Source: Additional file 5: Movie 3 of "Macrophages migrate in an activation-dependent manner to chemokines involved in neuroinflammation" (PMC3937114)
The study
The authors culture macrophages from blood monocytes of healthy human donors, leave them unstimulated (M0) or activate them with IFNγ plus LPS (M1) or IL-4 (M2), and compare their behaviour towards chemoattractants relevant to neuroinflammatory disease such as multiple sclerosis.

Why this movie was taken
It is one of three matching movies, one per activation state, with the chemokine CXCL12. This one shows M2 macrophages (IL-4, 10 ng/mL, 48 h). Cells are in a TAXIScan device, where two opposing chambers are joined by a migration path 260 µm long; cells are loaded in one well, lined up at a starting line, and CXCL12 (30 ng/mL) is added to the opposite well. Single panel, greyscale, with no fluorescent marker described. The paper does not name the fixed dark-outlined rectangles. Recording was at 37°C, one image every 30 s for 1 h; no clock or scale bar is visible in the supplied frames, and whether the file covers exactly that hour is unsure.

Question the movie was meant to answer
How do M2 macrophages behave, in position and in shape, when CXCL12 is supplied from the opposite side?

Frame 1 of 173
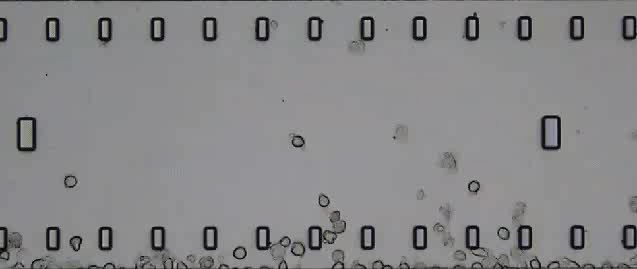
The cells are human blood-derived macrophages, held for 48 h in IL-4, which in other work acts through STAT6 to drive the M2 programme. They are crowded along one edge of the path, presumably the loading side, and CXCL12 should be diffusing from the opposite well to form a gradient. In leukocytes generally, CXCL12 binds CXCR4, and Gi signalling through PI3K and Rac builds actin at the side sensing more ligand, while RhoA and myosin retract the rear. A responding macrophage should therefore flatten, push out a leading lamella and advance. The experiment tests whether M2 cells do this, and the controls for interpretation are shape as well as net travel.

At present the population looks largely unpolarised. Most cells are round with a sharp dark rim, as expected of macrophages recently detached and only weakly adherent. A few already differ: one isolated cell in mid-path has a small protrusion, another near the starting line tapers slightly, and one by a post appears to trail a thin process. Paler, grainy cells with faint edges are probably spread flat, though some could be dying. The few cells already inside the path may have been carried there during loading, so their position is not yet evidence of chemotaxis.

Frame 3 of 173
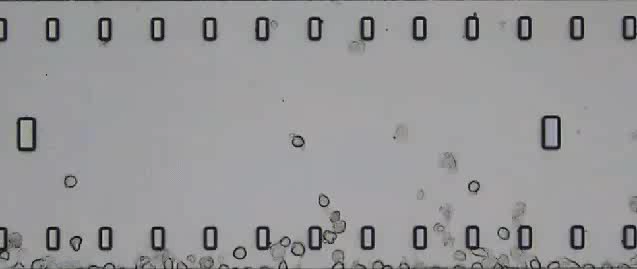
The macrophages have not visibly responded yet. Over this single recording step, probably about half a minute, every cell I can follow keeps its place and outline, including the isolated mid-path cell, whose small protrusion neither lengthens nor retracts, and the tapered cell nearer the starting line. The slight overall brightening is illumination, not biology.

This stillness means that no flow is sweeping the cells along at this moment, but one short step cannot exclude slow or later flow, so any coming displacement still has to be shown to be crawling. It says little about CXCR4 signalling: in other leukocytes receptor activation can reorganise actin within a minute, but macrophages generally crawl slowly, perhaps around a micrometre per minute, and CXCL12 may not yet have reached these cells. The existing protrusion and taper are therefore best treated as starting shapes, not as evidence of a response to the chemokine.

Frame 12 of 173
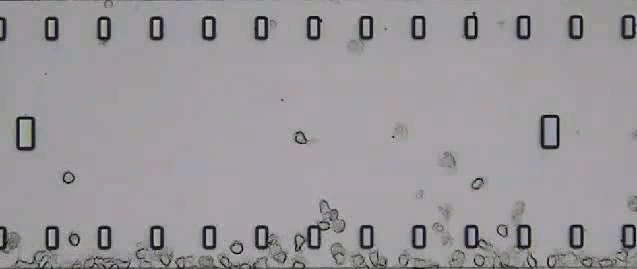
The M2 macrophages are now actively remodelling their surface, but without a common front pointing at the CXCL12 side. The isolated mid-path cell loses its small bump and draws out a thin, faint process sideways, across the expected gradient. The tapered cell near the starting line elongates, pales and settles about 10 µm back against its neighbours, while the cell that had a thin process by a post becomes ruffled and spread. Such changes need actin assembly and new adhesion, and paling probably means thinning on the substrate. Early CXCR4 signalling could drive this, but so could reattachment after loading.

More cells now fill the starting edge, and one beside a post becomes teardrop-shaped as it enters the gap, so some advance may be starting. However, several isolated round cells shift only 2-5 µm towards the CXCL12 side while pale, spread cells stay put, so slow drift of weakly attached cells remains possible. Their sideways shifts differ in direction, which fits uniform flow poorly. At the opposite edge, a rounded cell slides in from the CXCL12 well, moving the other way; it has not crossed the path.

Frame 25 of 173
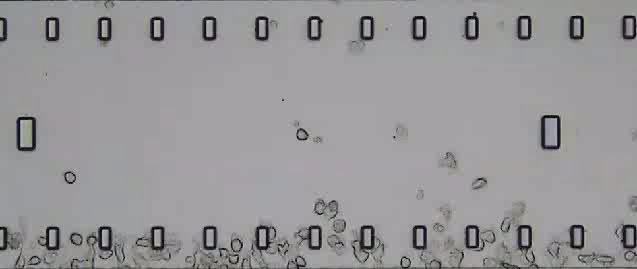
The M2 macrophages at the starting line are now leaving the crowd by active crawling. Many have flattened, elongated and pushed into the gaps between posts, with thin ragged edges that probably mark actin-driven lamellae. Beside one post, a cell releases its hold, advances towards the CXCL12 side and meets the tall cell ahead. Their outlines then become one, most likely because one crawls over the other; fusion within minutes is unlikely, even though prolonged IL-4 can promote it.

My suspicion of drift now weakens, because isolated round cells out in the path stay put while cells at the edge advance and change shape. CXCR4 guidance would explain this, but so would random motility or spreading out of a crowd into open space.

The mid-path cell argues against uniform polarisation: its body stays nearly still and compact, while faint patches appear on two opposite sides, probably thin competing protrusions, though shed fragments are possible.

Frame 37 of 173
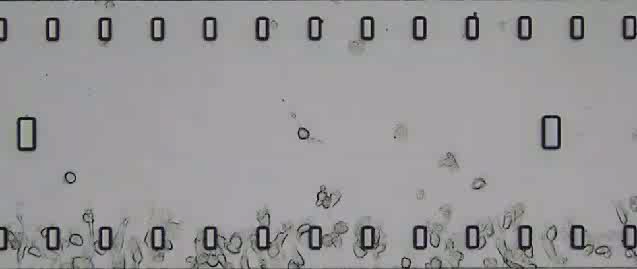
The M2 macrophages at the starting line are now polarising along the path. Several stretch past the posts towards the CXCL12 side, with ragged leading edges and, in some, a narrow body or tail behind. This shape fits Rac-driven actin assembly at the front and RhoA-myosin retraction at the rear. The shared direction fits CXCR4 guidance better than the earlier scattered ruffling did, although the crowd behind also leaves forward as the open way.

The pair just beyond the posts shows the sequence: one cell elongates, then pushes a small knob forward, while its neighbour spreads a thin lamella obliquely. Together they advance only about a cell diameter, so protrusion is outpacing body movement.

The response remains uneven. The mid-path cell rounds up and barely moves, while its faint extensions draw out thinner, one ending in a small distant tip. These could be probing processes or strands left attached. Other round or pale cells in the path stay put, which argues against bulk flow.

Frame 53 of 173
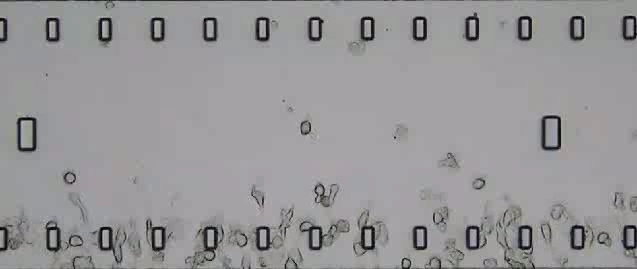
The M2 macrophages now turn polarity into net travel, in repeated steps of protrusion and body movement. The clearest case begins spread and ragged against a post: it broadens a lamella, pulls free, becomes compact, then stretches out again with a faint veil ahead, roughly 20 µm closer to the CXCL12 side. Shortening after spreading fits myosin contraction releasing rear adhesions. Another cell stretches its tail past a post, frees it, advances and pales as it probably flattens. Others emerge through several gaps, so recruitment continues along the line.

Forward protrusion does not guarantee travel. The cluster beyond the posts, which now looks like three cells rather than a pair, extends two arms along the path but hardly advances, perhaps held by mutual or substrate adhesion.

The mid-path cell, nearly stationary before, creeps several micrometres forward as its rear process rounds into a bead and fades, probably by retraction. Because it has no crowd behind it, this modestly supports guidance, although neighbouring round cells remain still.

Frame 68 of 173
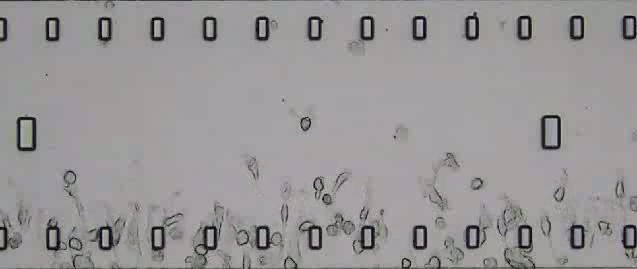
The M2 macrophages now migrate as elongated cells with a clear front and rear, and recruitment through the gaps continues. The leading crawler shows the cycle best: it starts compact, throws out a thin veil, moves its body into it, then draws in its tail, gaining about 28 µm, a little over one body length. Actin pushing the front while myosin releases the rear would explain that sequence. Below one of the two large mid-path posts, a rounded cell becomes a teardrop with a long forward process.

Contacts prove reversible. The cluster of three beyond the posts separates as its outer arm lengthens and curves forward, supporting the idea that mutual adhesion was holding it. Nearer the line, one tangled body resolves into a spindle and a pale, flat cell ahead, probably two overlapping cells.

The mid-path cell creeps only a few micrometres towards its faint forward process, and the other round cells hardly move. The shared direction fits CXCR4 guidance, but crowding remains an alternative, and no migrating cell has reached the CXCL12 side.

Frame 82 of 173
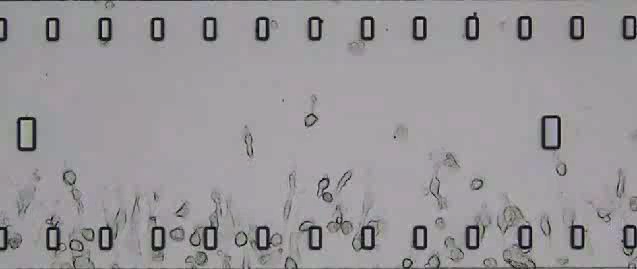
The M2 macrophages keep advancing by repeated crawling cycles. The leading crawler draws together, spreads a broad, pale veil ahead while its body narrows to a small rear, then gathers its mass where the veil was and stretches again, about 23 µm further on. This fits actin spreading and anchoring the front before myosin pulls the rear forward. The teardrop cell below the large mid-path post does the same differently: its body moves about 25 µm, up to about where its forward process had reached, then rounds, so that process probably served as an anchor.

The mid-path cell gives the best evidence for guidance so far. It extends a new process straight towards the CXCL12 side as its oblique one fades, and its body creeps a few micrometres forward, with no crowd behind it. It is only one cell, though.

The cells at the posts mostly lengthen along the path with little net travel, and some round or pale cells still do not move, so responsiveness or adhesion probably varies. No migrating cell has reached the CXCL12 side.

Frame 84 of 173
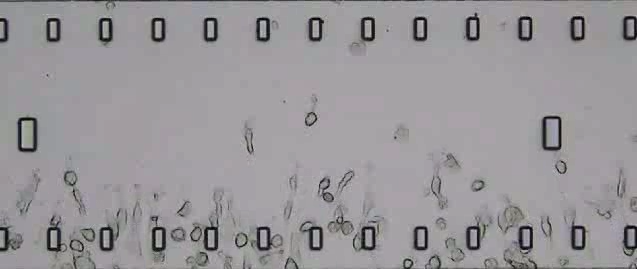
The M2 macrophages continue crawling without changing strategy, and over this interval, probably a minute or less, only small steps of the cycle are visible. The rounded cell below the large mid-path post creeps about 3 µm closer to it, with a faint process still ahead. It therefore resumes moving after rounding, perhaps because that process is holding and the cell body is being drawn towards it.

The leading crawler shortens slightly as its rear moves up a few micrometres while its front barely shifts, which fits myosin-driven rear release. Near the starting line, a compact teardrop cell moves about 3 µm forward through the gap beside a post and becomes oval, while a crescent-shaped cell ahead of it keeps its sharp rim and its place.

The mid-path cell keeps its forward process and becomes rounder, but any advance is too small to add to the case for CXCR4 guidance. Most cells at the posts keep their place and shape, so persistent elongation there still does not mean rapid travel.

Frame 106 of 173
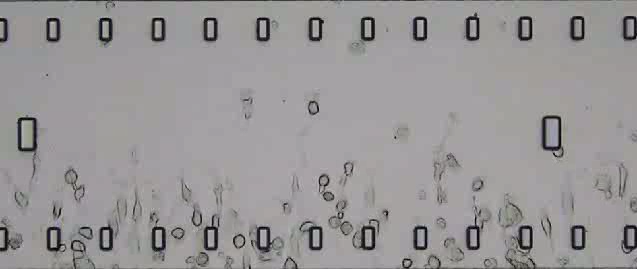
The M2 macrophages keep converting forward protrusions into travel, now most clearly in isolated cells. The leading crawler spreads a ragged, two-lobed veil while its rear stays narrow, then resolves into one long, pale cell about 35 µm further on, level with the mid-path cell it once trailed. Splitting then refocusing the front probably reflects competing actin lobes, one winning.

The mid-path cell advances about 11 µm, part of the way along its process, as that process shortens and fades. It stays rounded, so flattening is not required for movement, and my earlier expectation that responders should flatten was too strict. The cell below the large mid-path post likewise creeps up to touch it. With no crowd behind these cells, their shared direction strengthens the case for CXCR4 guidance, though without a no-gradient control it is not proof.

Below the other mid-path post, a spread, ragged cell appears to draw out a long process up to the post, then separates into a thin front part along the post and a body that stays behind, probably two cells. Nearer the line, a round cell becomes a forward-pointing teardrop, and a spindle cell sends out a long, faint process. Other cells still do not move.

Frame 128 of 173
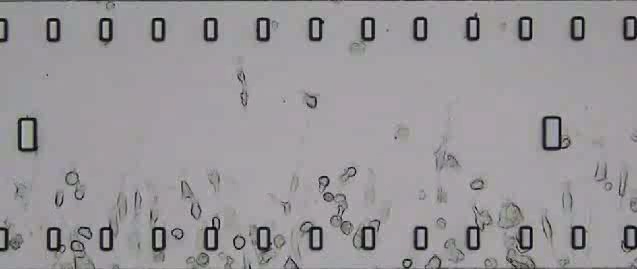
The leading M2 macrophages continue up the path, now well ahead of the crowd. The leading crawler gathers from a pale, spread form into two denser lobes joined by a narrow waist. Its front gains about 20 µm and its rear about half that, so protrusion again outruns rear retraction. My reading of it as one cell is now less secure, because two cells moving in tandem would look similar.

The mid-path cell creeps another 7 µm or so forward and becomes angular, with a faint fringe ahead, so it crawls without fully flattening. The cell at the large mid-path post works round its corner and up its side, keeping the same overall direction, though the wall may also guide it. These isolated advances again favour CXCR4 guidance over crowding.

Nearer the line, a compact cell moves steadily off its post and a clump resolves into separate cells. The spindle cell keeps its long process but barely travels, and several round or pale cells remain still. No migrating cell has reached the CXCL12 side.

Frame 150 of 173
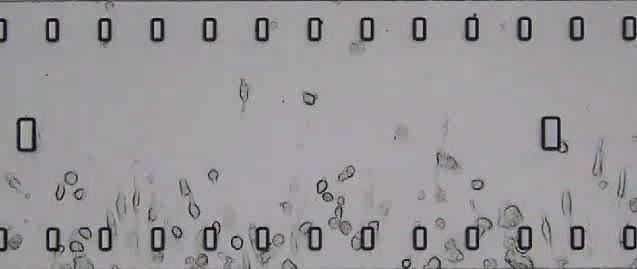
The front-running M2 macrophages now stall or give back ground, while some cells behind still polarise forward. The leading crawler's front first reaches a few micrometres further, then pulls back roughly 15 µm as its two lobes draw together into one spindle, its rear hardly moving. A lamella that fails to anchor, collapsing under myosin tension, would explain this. The merging favours one cell over my tandem-pair alternative, though overlap remains possible. The mid-path cell becomes more angular and gains only about 2 µm, and the cell on the large mid-path post slips back to its corner. Receptor desensitisation, a flattening gradient or simple pausing are all possible, so persistence is weaker than my earlier notes suggested.

Behind them, a ragged, flat cell lengthens obliquely forward, thins its tail and leaves a small bead, probably a retraction remnant or shed fragment. Near the far edge, another becomes a long spindle with its tip about 25 µm further forward. One pale cell rounds up, showing that spreading is reversible. No migrating cell has reached the CXCL12 side.

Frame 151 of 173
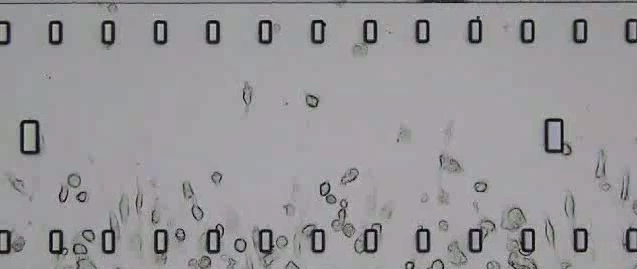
The M2 macrophages hold their polarity and positions over this single step, probably half a minute or less. The whole field shifts a few micrometres together with the posts, so that is stage movement, not migration or flow. Measured against the posts, the leading crawler, the mid-path cell and the cell at the large mid-path post's corner all keep their place and shape. The stall therefore persists, but so short an interval cannot distinguish CXCR4 desensitisation from an ordinary pause.

The one plausible change is in the long spindle near the far edge: its thin forward tip now reaches about 8 µm less far, while its rear stays put. A poorly anchored protrusion pulled back by myosin would do this within seconds, but so faint a tip could also have dropped out of focus or contrast. If real, it is another case of a front that fails to anchor, and the 25 µm extension noted before should not be counted as travel.

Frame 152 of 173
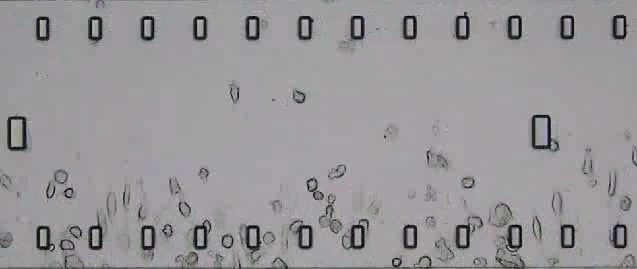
The M2 macrophages show no new migration over this single step, again probably half a minute or less. The field shifts, mostly sideways, by roughly 13 µm, posts and cells together, so this is device or stage movement. Measured against the posts, the mid-path cell and the cell at the large mid-path post's corner stay put, and the spindle and spread cells near the starting line keep their places and long axes. Their stable polarity suggests that front and rear remain organised even while travel has paused.

The far-edge spindle's forward tip stays about where it had withdrawn to and now ends in a compact bead. A rounded end fits a process retracting under myosin tension and makes a loss of contrast alone a less likely explanation. The leading crawler also looks a few micrometres shorter, mostly at its faint tips, though the slightly softer image could contribute there. The stall persists, but this interval cannot separate CXCR4 desensitisation from an ordinary pause.

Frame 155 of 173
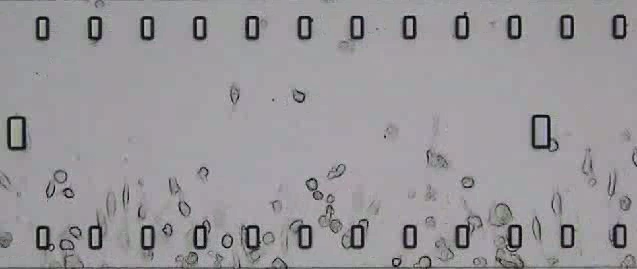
The M2 macrophages remain polarised but almost stationary over this interval, probably about 1 minute. Measured against the posts, the mid-path cell and the cell at the large mid-path post's corner gain no clear ground, and the leading crawler has if anything edged back about 2 µm. The crawler looks slightly narrower with a more defined central ridge, which could reflect myosin drawing its body together, but the change is close to the limit of detail.

Near the starting line, one cell's faint forward streak resolves into a denser bead at its tip while its body stays put. Cytoplasm gathering at an anchored tip, or a process starting to retract, would both explain this. A small rounded cell further out shows its trailing process more clearly without moving forward. These cells are therefore not inert, but their surface changes are not producing travel. Retained front-rear shape suggests that polarity outlasts movement, though slow crawling alone could leave so little displacement, so desensitisation of CXCR4 remains unproven.

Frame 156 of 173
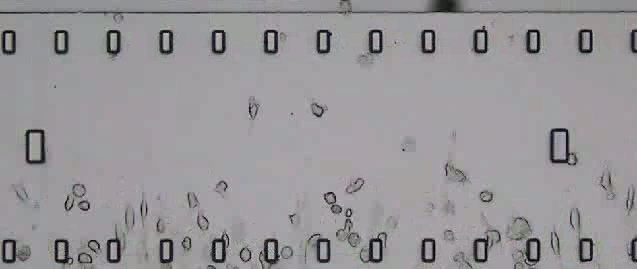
The M2 macrophages do not migrate over this single step, and their front-rear shapes persist. The field shifts by about 22 µm, posts and cells together, so this is stage or device movement. Measured against the posts, the leading crawler, the mid-path cell and the cell at the large mid-path post's corner gain nothing, and the spindles near the starting line keep their lengths and long axes. Small differences in faint tips and edges are too slight to read as protrusion or retraction.

Even the rounded cells keep their spacing from the posts through this shift. They are therefore probably attached rather than floating, and their immobility may reflect weak polarisation or receptor response rather than lack of adhesion, though still fluid would also leave loose cells in place.

The shift also brings a rounded cell beyond the far posts, at the edge of the CXCL12 well, more fully into view. Its edge was already visible at the frame boundary, so it is not a new arrival at the CXCL12 side.

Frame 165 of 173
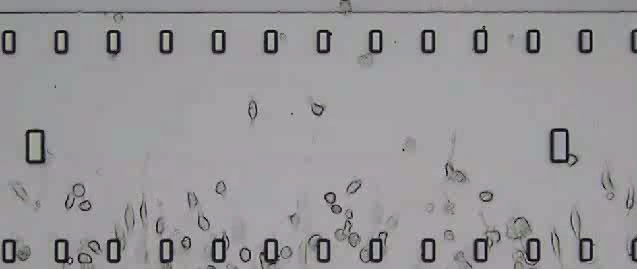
The leading M2 macrophages are contracting and rounding rather than travelling, over perhaps 3-5 minutes. The front-running crawler gradually loses its ragged forward fringe and side folds and becomes a smooth, narrow oval, with only faint traces ahead and behind and its body almost in place. A small cell nearer the line also rounds up as its trailing process shortens, yet gains no clear ground. Near the far edge, the long spindle shortens too, its body settling against a small round remnant that already lay behind it. Withdrawal of actin-rich edges under myosin tension would explain all three, and its stepwise course makes a focus change less likely. In these cells, then, polarity does not reliably outlast movement, as I suggested earlier.

Other cells still protrude. A ragged cell lying against a stationary pale one shows a more continuous, slender process towards the CXCL12 side. The mid-path cell stays put, with only a faint hint of a process ahead. Such uneven behaviour fits individual pauses better than synchronous CXCR4 desensitisation, though a weakening gradient remains possible.

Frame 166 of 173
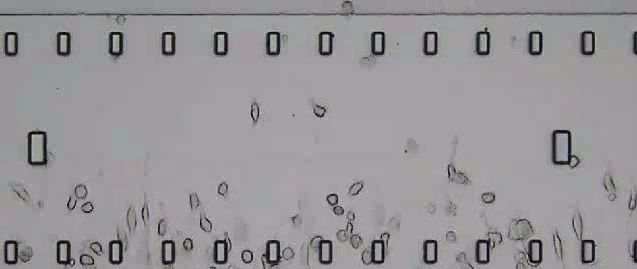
The M2 macrophages hold their positions and shapes over this single step, probably half a minute or less. The posts and cells shift together by a few micrometres, which is stage movement. Measured against the posts, the front-running crawler stays a smooth, narrow oval and does not rebuild its forward fringe, so its contraction has not yet been followed by a new protrusive cycle. The mid-path cell and the cell at the large mid-path post's corner alter their outlines only slightly, too little to call protrusion or retraction.

The slender process pointing towards the CXCL12 side keeps its length and direction while its cell body stays behind. Its persistence fits a process anchored to the substrate, as either a slowly extending front or a strand under tension. The pause therefore continues, but this interval adds nothing for or against CXCR4 desensitisation or a weakening gradient.

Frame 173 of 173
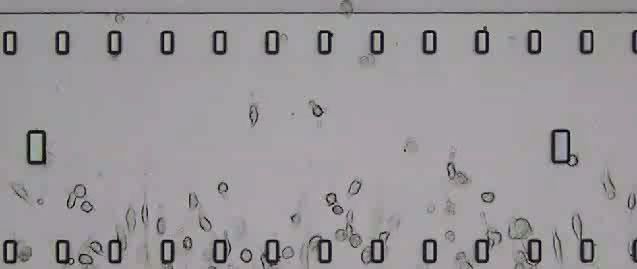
The M2 macrophages end the recording still remodelling, but without net travel. The mid-path cell, stalled for several minutes, turns a faint forward process into a small, dense knob pointing obliquely towards the CXCL12 side, while its body stays put. It can therefore still build an actin-rich front, which argues against complete CXCR4 desensitisation in this cell, although spontaneous probing would look similar.

Other cells withdraw. The slender process of the ragged cell beside the pale one gives way to a small bead ahead of a stationary body, which thickens into a compact oval, probably by collapse or retraction, so my reading of it as an anchored, slowly extending front looks less likely. An abrupt image refresh makes its timing uncertain. The leading crawler slips back about 3 µm, rear as well as front, leaving a faint trace ahead; its centre has now lost about 15 µm since its most forward point. The cell at the large mid-path post's corner becomes smoothly round.

Overall, repeated crawling carried some M2 cells well up the path, but many stayed near the start, and no migrating cell was seen reaching the CXCL12 side. The shared direction supports guidance without proving it.

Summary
M2 macrophages probably crawl here by actin-driven extension at the front, new adhesion and myosin-driven rear retraction. CXCL12 sensed through CXCR4 may bias where the front forms, but neither the molecules nor the gradient are visible. About a quarter of the frames repeat the one before, so the 173 frames fit roughly the stated hour, about 21 s each; times below assume this. Distances take the path between its two edge lines as 260 µm.

At frame 1 most cells are round and crowded at the starting line. By frame 25 (about 9 min) they flatten and enter the gaps between posts. By frame 53 (about 18 min) many are elongated along the path and some gain ground by repeated protrusion and retraction. By frame 106 (about 37 min) the leading crawler is over halfway up the path, and the isolated mid-path cell has advanced without a crowd behind it. After about frames 128-138 (44-48 min) the front-runners stall or slip back, though polarised cells remain behind them. The late whole-field shifts, posts included, are device or stage movement. Some round and pale cells barely move throughout.

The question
The movie answers this partly. With CXCL12 opposite, many M2 macrophages change from round to elongated or ragged and spread into the near half of the path (frames 1, 53, 106). The leading crawler covers about 125 µm between frames 37 and 138, some 3-4 µm per minute. A few others go well up the path, but most remain near the start and gain little ground late (frames 155, 173). I saw no cell cross the path. A round cell beyond the far posts slides in from the CXCL12 well in frames 5-12, so it is not a migrant.

In the matching movies, a few M0 cells pass the first posts. M1 cells at the line change shape but do not move on into the path, and cells already inside it keep their places. M2 cells are clearly the most motile of these three recordings, although the M0 line holds far fewer cells. These movies all contain CXCL12, so chemotaxis is not established. The isolated cell's advance favours guidance, yet random motility and dispersal from the crowd remain possible without a no-CXCL12 or uniform-CXCL12 control.

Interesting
1. The mid-path macrophage advances roughly 40 µm while staying compact, whereas the leading crawler spreads broad veils (frames 1-128). They may use different balances of adhesion and contractility. I am confident of the shapes, not the mechanism. Actin and adhesion imaging, with Arp2/3 or myosin inhibitors, would test this.

2. The front-runners stall beyond mid-path after about frames 128-138, and the leading crawler's centre then slides back about 15 µm, while some cells behind still extend. CXCR4 desensitisation, a flattened gradient or ordinary pausing could explain it. In human monocytes, CXCL12 causes CXCR4 internalisation during migration (PMC4670914), which makes desensitisation plausible but not shown here. I am fairly sure of the stall; the last protrusion argues against complete desensitisation in one cell. Tracking a size-matched fluorescent tracer, renewing CXCL12 and imaging CXCR4 internalisation would separate these.

3. Neighbouring macrophages differ sharply: some round cells within the path hardly move while others travel. This could reflect variable CXCR4, adhesion, IL-4 response or viability. The difference is clear, its cause a guess. Live viability dye, then CXCR4 and M2-marker staining of tracked cells, would test it.

